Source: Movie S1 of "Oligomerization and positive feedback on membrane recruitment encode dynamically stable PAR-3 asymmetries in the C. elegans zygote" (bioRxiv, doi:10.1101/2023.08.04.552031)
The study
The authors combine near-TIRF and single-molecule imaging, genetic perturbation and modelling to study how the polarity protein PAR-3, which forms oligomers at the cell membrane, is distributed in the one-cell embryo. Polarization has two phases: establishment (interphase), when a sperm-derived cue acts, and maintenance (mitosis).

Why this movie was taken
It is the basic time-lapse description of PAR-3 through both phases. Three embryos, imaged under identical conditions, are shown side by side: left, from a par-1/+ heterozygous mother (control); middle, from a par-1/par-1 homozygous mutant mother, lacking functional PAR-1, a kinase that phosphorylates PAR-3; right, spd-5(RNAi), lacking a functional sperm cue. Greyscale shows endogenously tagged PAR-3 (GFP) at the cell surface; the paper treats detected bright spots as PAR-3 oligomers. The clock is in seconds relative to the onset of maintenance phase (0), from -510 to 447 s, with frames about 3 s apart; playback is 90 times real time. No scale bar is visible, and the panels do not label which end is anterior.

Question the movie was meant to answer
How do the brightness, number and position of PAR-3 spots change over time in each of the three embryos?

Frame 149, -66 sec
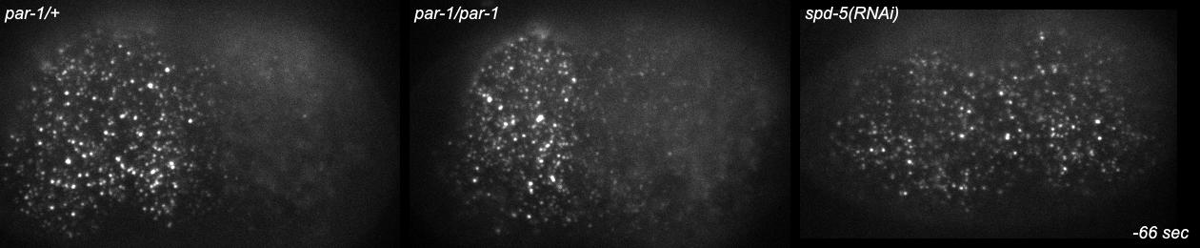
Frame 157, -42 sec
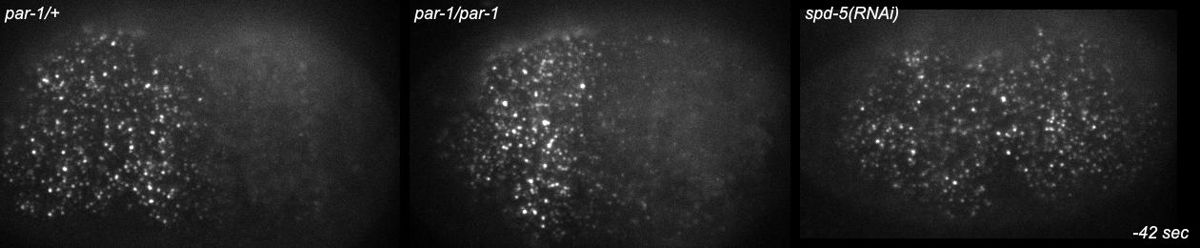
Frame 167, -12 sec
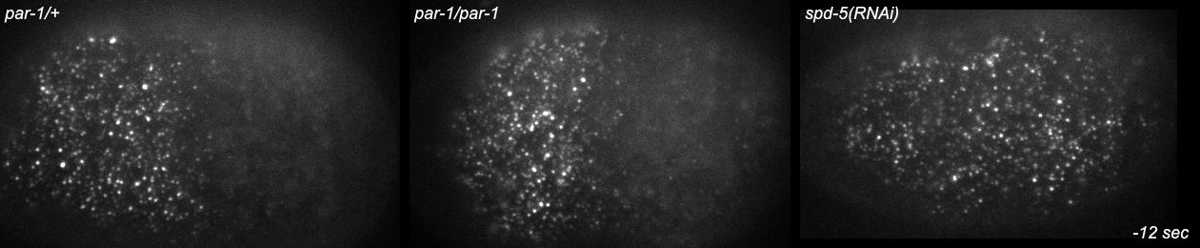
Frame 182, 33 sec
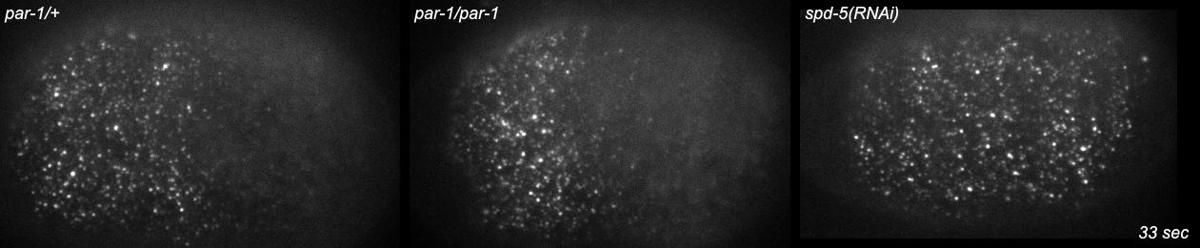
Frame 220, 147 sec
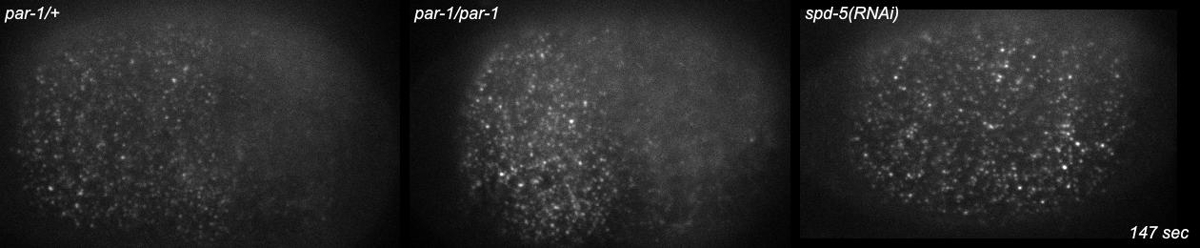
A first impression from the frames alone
PAR-3 oligomers stay large past maintenance onset in spd-5(RNAi), then decline about 100 s late. Seen: control spots dim from about 15 s, while spd-5(RNAi) spots are at or near their brightest and most numerous from about 0 to 90 s and fall mainly after 100 to 120 s. Bleaching alone would not give such different onsets under identical imaging. Inference: centrosome function may help time the mitotic switch that disperses PAR-3. From established knowledge, SPD-5 scaffolds mitotic kinases such as PLK-1 at centrosomes, so their cortical activity could be delayed. Alternatively, time zero may be assigned differently when there is no furrow or polarity landmark.

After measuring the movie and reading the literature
Late PAR-3 dimming probably reflects the movie clock
In one embryo lacking centrosome function the PAR-3 spots fade about 90 seconds later than in one control on the movie's clock, but the paper's figure places time zero for that same embryo 69 seconds later and its six-embryo average shows no delay, so the lag is probably a matter of where zero was set.

The deciding test, aligning embryos by nuclear envelope breakdown, cannot be run: the movie has no nuclear marker and holds one spd-5(RNAi) embryo. What follows is about one embryo of each genotype.

As the zygote enters mitosis, PAR-3 oligomers at the membrane shrink; PLK-1 is known to drive this. The first reader saw spd-5(RNAi) spots stay bright past the marked onset and suggested that centrosomes help time the switch.

The observation is real in 1 of 1 embryo. Control spots complete half their fall at 45-48 s, spd-5(RNAi) spots at 138-141 s; the best lag is 84-87 s, and both halves of the embryo show it. Later re-rise and steady background argue against bleaching and focus. Spot number does not fall with brightness.

The interpretation is not supported. Figure S1A shows this same embryo with printed times -400, 0 and 240 s. All 3 of 3 stills match movie frames whose clock reads -330, 69 and 309 s. On the figure's clock half-fall comes near 70 s, close to my reading of about 66 s for the control mean (n = 8). Methods set zero where intensity begins to fall sharply, which a panel still on plateau at 90 s does not satisfy. The spd-5 mean (n = 6) half-falls near 40 s.

Several results cut against a simple correction. The 69 s shift leaves 15-24 s of lag, and the minimum is delayed 114 s. The corrected embryo remains about 30 s later than its group mean. The untimed stills of Figure 2 resemble the control and par-1 panels at frames that, if spaced the same way, would put their zeros at -111 and -81 s. On that reading spd-5 would fall earliest. The movie clock fits the published averages better for those two embryos, so I trust it there, but this is inference.

So what is seen is a lag whose size, and even sign, depends on which of the paper's clocks is used. Untested are the cause of the mismatch and whether any true delay exists relative to mitotic entry, which alignment on the fall would hide. S6 and S7 have no spd-5 panel. Their clocks advance about 1 s per frame, although their first and last frames correspond to Figure 7 stills 240 s apart; movie clocks in this set need care.

I commit to clock alignment at about 80%, with 8% for variability alone, 11% for the two biological rivals and 1% for imaging artefacts. Interest is low.

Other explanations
1. Real delay of PAR-3 dispersal relative to mitotic entry after SPD-5 loss (about 6%). For: clean 84 s lag in 1 embryo, in both halves; PLK-1 is known to disassemble PAR-3 clusters. Against: figure offset in 3 of 3 stills, no delay in the n = 6 mean. Aligning on the fall itself would erase such a delay, so the average does not exclude it.

2. Movie zero set by the end of cortical contraction, with dimming uncoupled from it (about 5%). Patch tracking showed no sharp arrest in either embryo and did not separate drift, so it does not test this.

3. Embryo-to-embryo variability alone (about 8%). Half-falls of undepleted embryos in S1, S6 and S7 range 45-93 s if S6/S7 frames are 3 s apart; 141 s lies outside, but only four embryos were counted.

4. Bleaching, focus or saturation (about 1%). Against: late re-rise and steady background.

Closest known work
PMC7859328 (opened, review; nearest): PLK-1 disassembles PAR-3 clusters at maintenance, and clusters persist in plk-1 mutants. Same mitotic dispersal; no spd-5 timing in the passages read.
PMC5563072 (opened at keyword passages): clustering decreases when embryos enter maintenance. Same decline; no spd-5 timing seen.
PMC6417861 (opened at keyword passages): spd-5(RNAi) reduces cortical AIR-1; concerns PAR-2 domains, no PAR-3 dimming time.
From memory only, not found in searches: 2007 work that centrosomes and AIR-1 promote timely mitotic entry in C. elegans.
Left as new: nothing biological is established; only the clock mismatch.

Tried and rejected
Bleaching, splices, focus and background drift as causes. Patch tracking as an independent cell-cycle clock: uninformative. Trough and re-rise as a clock: lag 87-90 s in whole panel and left half, but poorly constrained in the right half, where the best fit was 12 s. Whole-panel par-1 lag fits varied from -27 to 60 s with the metric, so par-1 is weak as a second control. S6 and S7 contain no spd-5. Figure pixels were not available to scripts, so stills were matched by eye.

